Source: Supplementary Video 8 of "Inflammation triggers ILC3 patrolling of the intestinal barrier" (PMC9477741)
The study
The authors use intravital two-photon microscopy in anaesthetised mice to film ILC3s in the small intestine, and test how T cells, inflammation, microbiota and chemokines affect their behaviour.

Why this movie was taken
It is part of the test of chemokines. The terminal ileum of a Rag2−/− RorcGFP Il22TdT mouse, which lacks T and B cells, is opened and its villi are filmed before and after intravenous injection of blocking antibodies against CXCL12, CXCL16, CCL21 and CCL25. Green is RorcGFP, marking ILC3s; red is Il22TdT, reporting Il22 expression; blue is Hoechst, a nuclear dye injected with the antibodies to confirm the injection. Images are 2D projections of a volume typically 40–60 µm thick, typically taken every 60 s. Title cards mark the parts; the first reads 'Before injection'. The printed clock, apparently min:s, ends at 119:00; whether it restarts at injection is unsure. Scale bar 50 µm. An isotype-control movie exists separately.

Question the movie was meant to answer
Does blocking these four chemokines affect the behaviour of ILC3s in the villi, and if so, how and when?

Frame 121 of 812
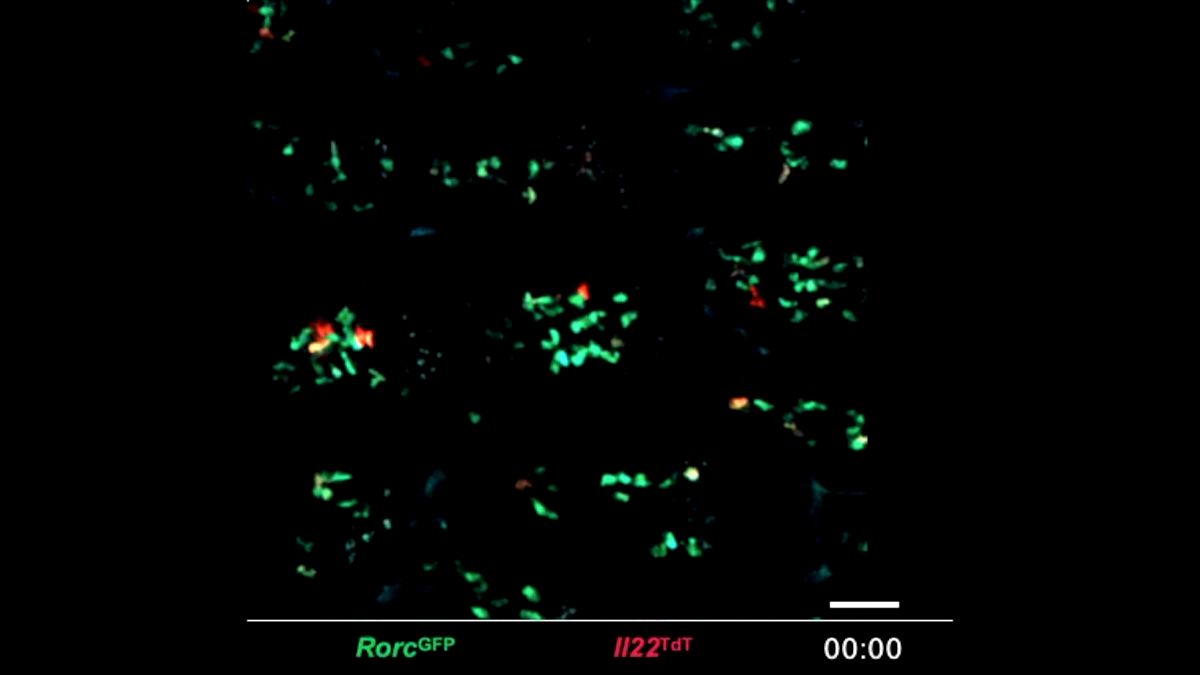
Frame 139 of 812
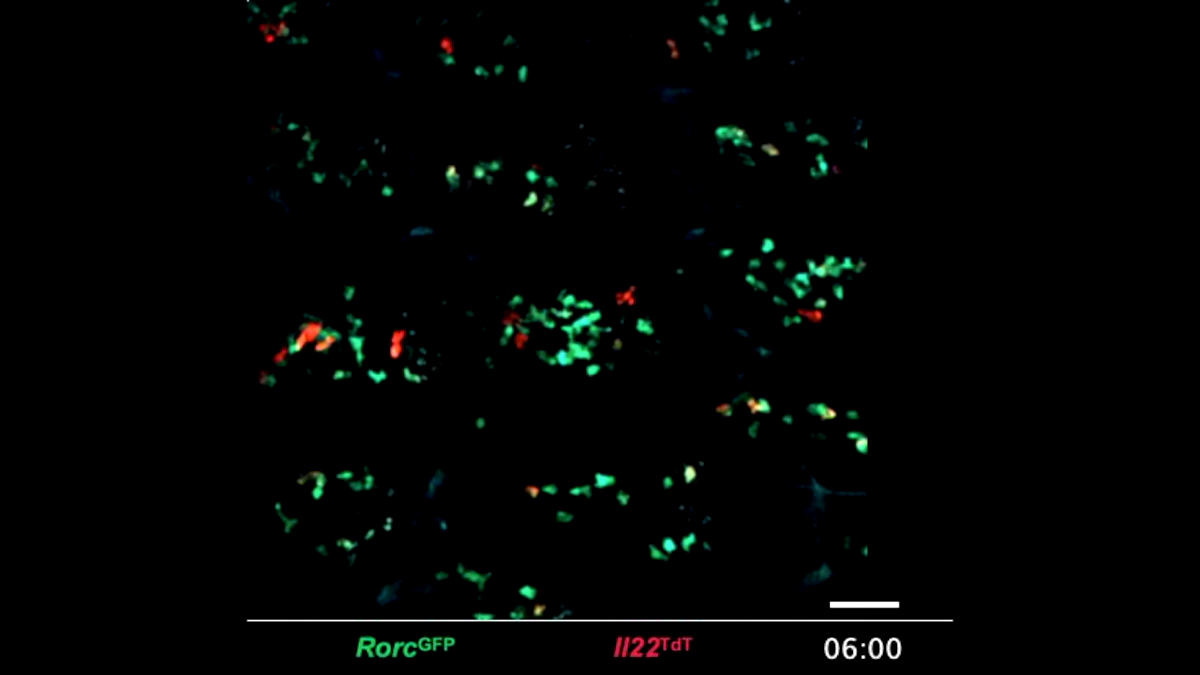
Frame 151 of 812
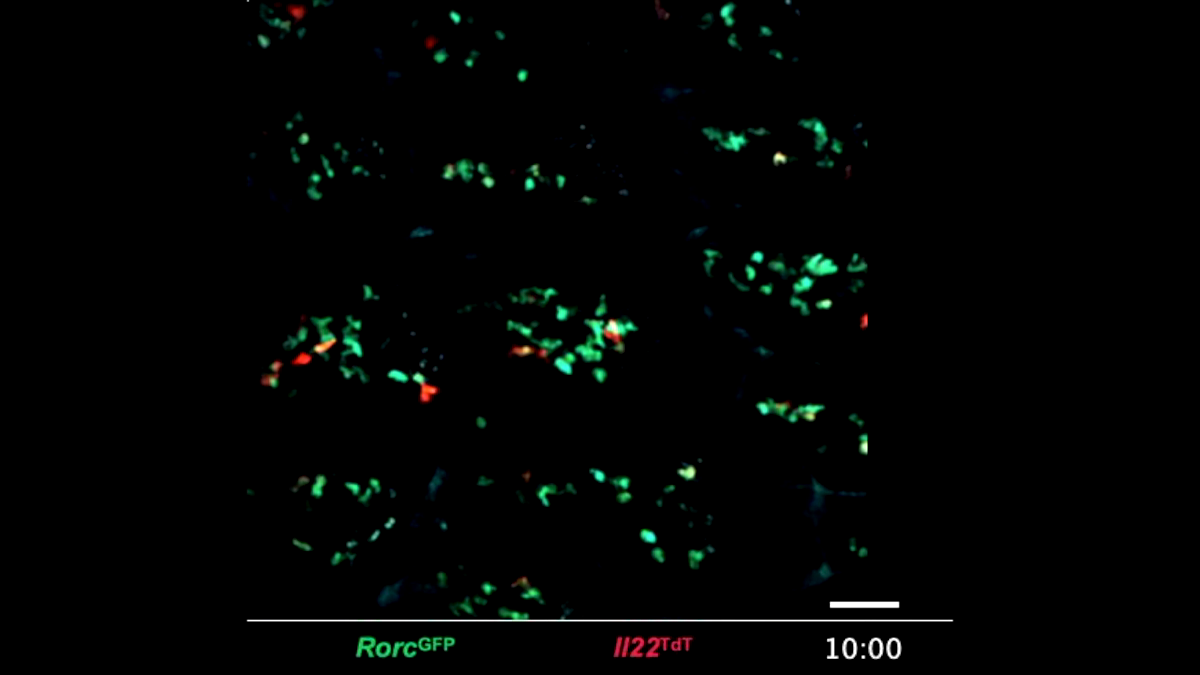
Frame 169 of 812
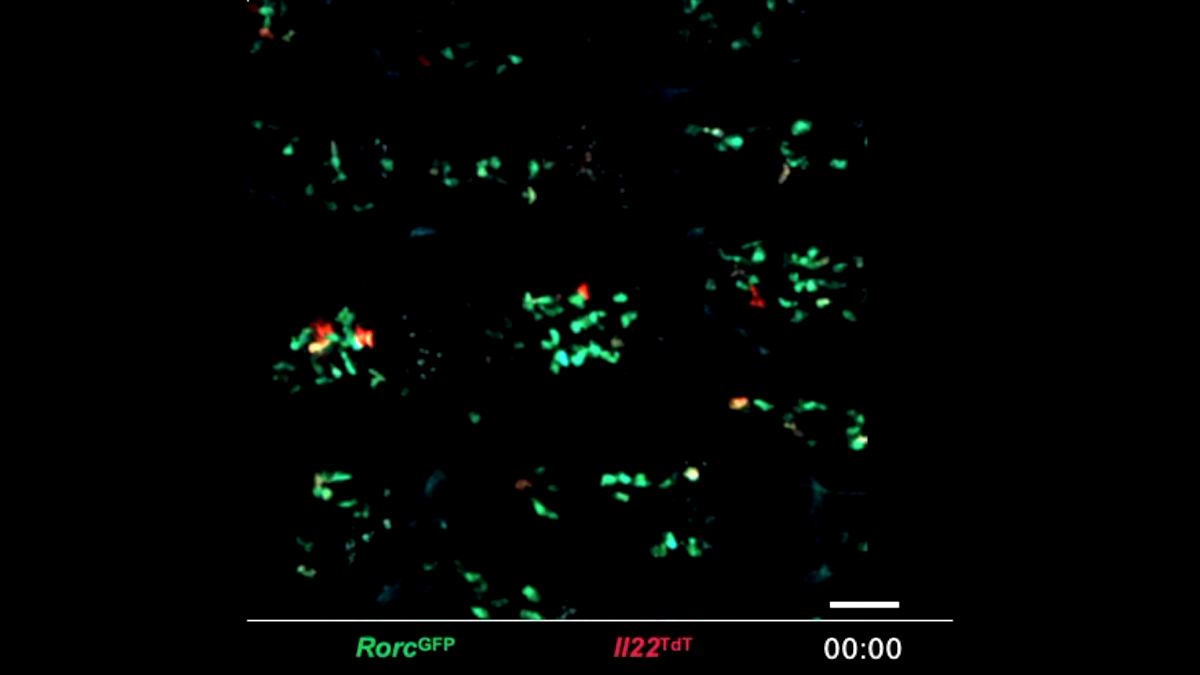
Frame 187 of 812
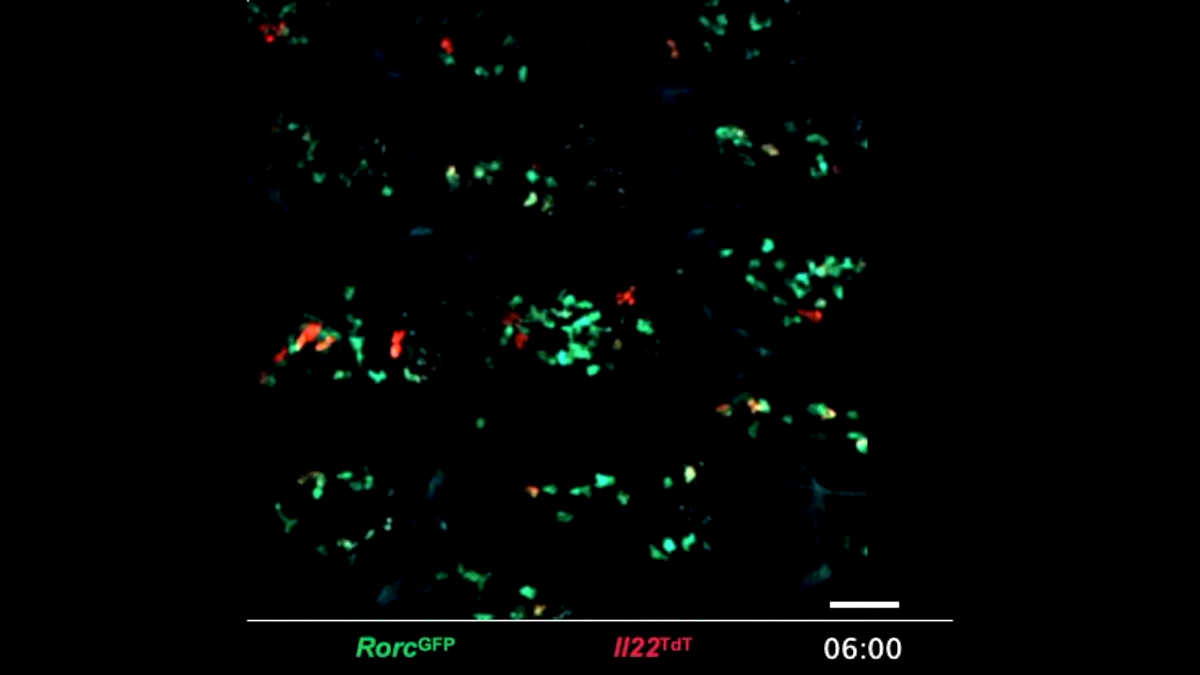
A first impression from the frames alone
Blockade may remove long runs rather than slow the crawling itself. My tracking notes say the share of cells moving more than 10 µm in 5 min fell from about a quarter to about 5%, while typical displacement roughly halved. The runs that remain keep near-baseline speed: about 10 µm/min in a bright Il22TdT+ cell at 26-30 min and probably in a central-cluster cell at 75-80 min, against 5-14 µm/min before injection. Inference: the chemokines may set how often a cell switches from pause to run, not how fast actin drives it. Very few late runs were measured, and imaging fatigue could also lower run frequency.

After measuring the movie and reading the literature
Blocked gut immune cells run less often
In one mouse given chemokine-blocking antibodies, green immune cells in the gut villi made about a fifth as many runs at roughly unchanged speed, but they also crept less between runs, and one of two control movies lost over half its runs.

The reader proposed that blocking four chemokines removes ILC3 runs while leaving crawling itself intact. Two tests this needs came out against it: motion outside runs also falls, and one of two isotype movies loses runs in the same way. A third, verified late runs in GFP-bright cells, could hardly be made.

The population numbers hold. Displacements over 10 µm in 5 min fall from 26.8% to 5.6%, and the median from 5.1 to 2.1 µm; image correlation, which needs no tracking, agrees. Among green objects, track segments with a run fall from 75 of 146 to 73 of 468, and run starts from 4.21 to 0.87 per cell-hour, while in-run speed goes from 6.50 to 6.37 µm/min (100 and 83 runs). Thresholds can manufacture constancy, so I tested it: slowing every step predicts 5.0 µm/min in runs and about a ninth of the large displacements seen, and synthetic half-speed cells read as slow.

Against it: segments without runs shrink to 0.55 of baseline displacement, and the isotypes shrink too, to 0.71 and 0.57. Run duration is unchanged, so long runs are not singled out. Only 7 late runs pass strict linking, and 3 of those are bright red cell(s) at the lower left. A GFP-poor cell there is probably the one cited at 26-30 min. At 73-76 min only short candidate runs were found in the central cluster. Many sampled late runs look mislinked.

Controls: gated run rate at the end is 0.21 of baseline under blockade, 0.89 in isotype Video 9 and 0.44 in Video 11, all at near-constant in-run speed. Anti-CCL25 falls furthest, but its last value matches the artefact rate. 'Fewer runs, same speed' is therefore not by itself a mark of chemokine loss. The paper's isotype plots show no slowing, which disagrees with my Video 11 result.

The paper already plots lower speed and more arrest, defined as time below 3 µm/min. The nearest opened result elsewhere is Orai1 block in T cells, where mean velocity changes through pause frequency alone. What is left is a run/pause split for ILC3s in one movie. Seen: fewer runs, similar in-run speed, less motion between runs. Untested: cause, switch or subset, and other mice.

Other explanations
1. A responsive subset stops; an insensitive subset keeps running. FOR: late gated tracks cut to 12 steps are mildly overdispersed, var/mean 1.43, n=162 (141 with none, 17, 2, 2), against 0.83 at baseline, n=47, and 0.93-1.06 in late isotypes; the paper reports CCR9 on NKp46+ ILC3s. AGAINST: the excess rests on very few tracks and could be mislinks. About 40%; cannot be separated from less frequent running in every cell.
2. Imaging fatigue or tissue decline. FOR: isotype Video 11 loses 56% of gated runs, at the same in-run speed; non-run motion falls in both isotypes; ungated, Video 9 ends at 0.83/h. AGAINST: Video 9 holds for 72 min; the paper's isotype plots show no loss. Contributor about 50%; whole effect about 15%.
3. Threshold and linking artefact makes in-run speed look constant. FOR: speeds are confined between 3.5 and 12 µm/min, false runs average about 6, sampled late runs are often poor. AGAINST: strict runs keep speed, but few. About 25%; can account for the last anti-CCL25 segment.
4. Uniform slowing of all cells. Disfavoured by; under 10%.

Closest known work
Nearest opened: PMC5747518 (passages read). Blocking Orai1 raises mean T-cell velocity through fewer pauses, with no detectable change in maximum or minimum instantaneous velocity and unchanged pause duration. SAME: a change in mean speed traced to pause frequency with speed while moving kept. DIFFERENT: T cells, calcium channel, opposite direction.
PMC9477741 (source, opened): same movie and arrest; does not separate run frequency from in-run speed.
Abstracts only, not opened: PMC10556561 (walk statistics of brain T cells), PMC4459086 (low-motility T-cell state independent of chemokine receptor level), PMC4431811 (statistical pitfalls, including CCR7-/- T cells).
LEFT AS NEW: the run/pause split for villus ILC3s under chemokine blockade, in one movie. Searches found no such analysis among openly licensed titles and abstracts.

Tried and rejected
Uniform slowing: disfavoured by two nulls. Selective loss of LONG runs: rejected on unchanged duration. Display and clock artefacts: baseline magnified 1.13x and looped; corrected. Synthetic linking controls (first version crashed). Subset test by run counts per track: suggestive, too few tracks. Red-channel tracking carries no weight: crowded links, output cut off. Gated post-injection Video 10 failed twice with script errors, so only ungated values are given. A check failed and was replaced by a check. Visual checks were unblinded.

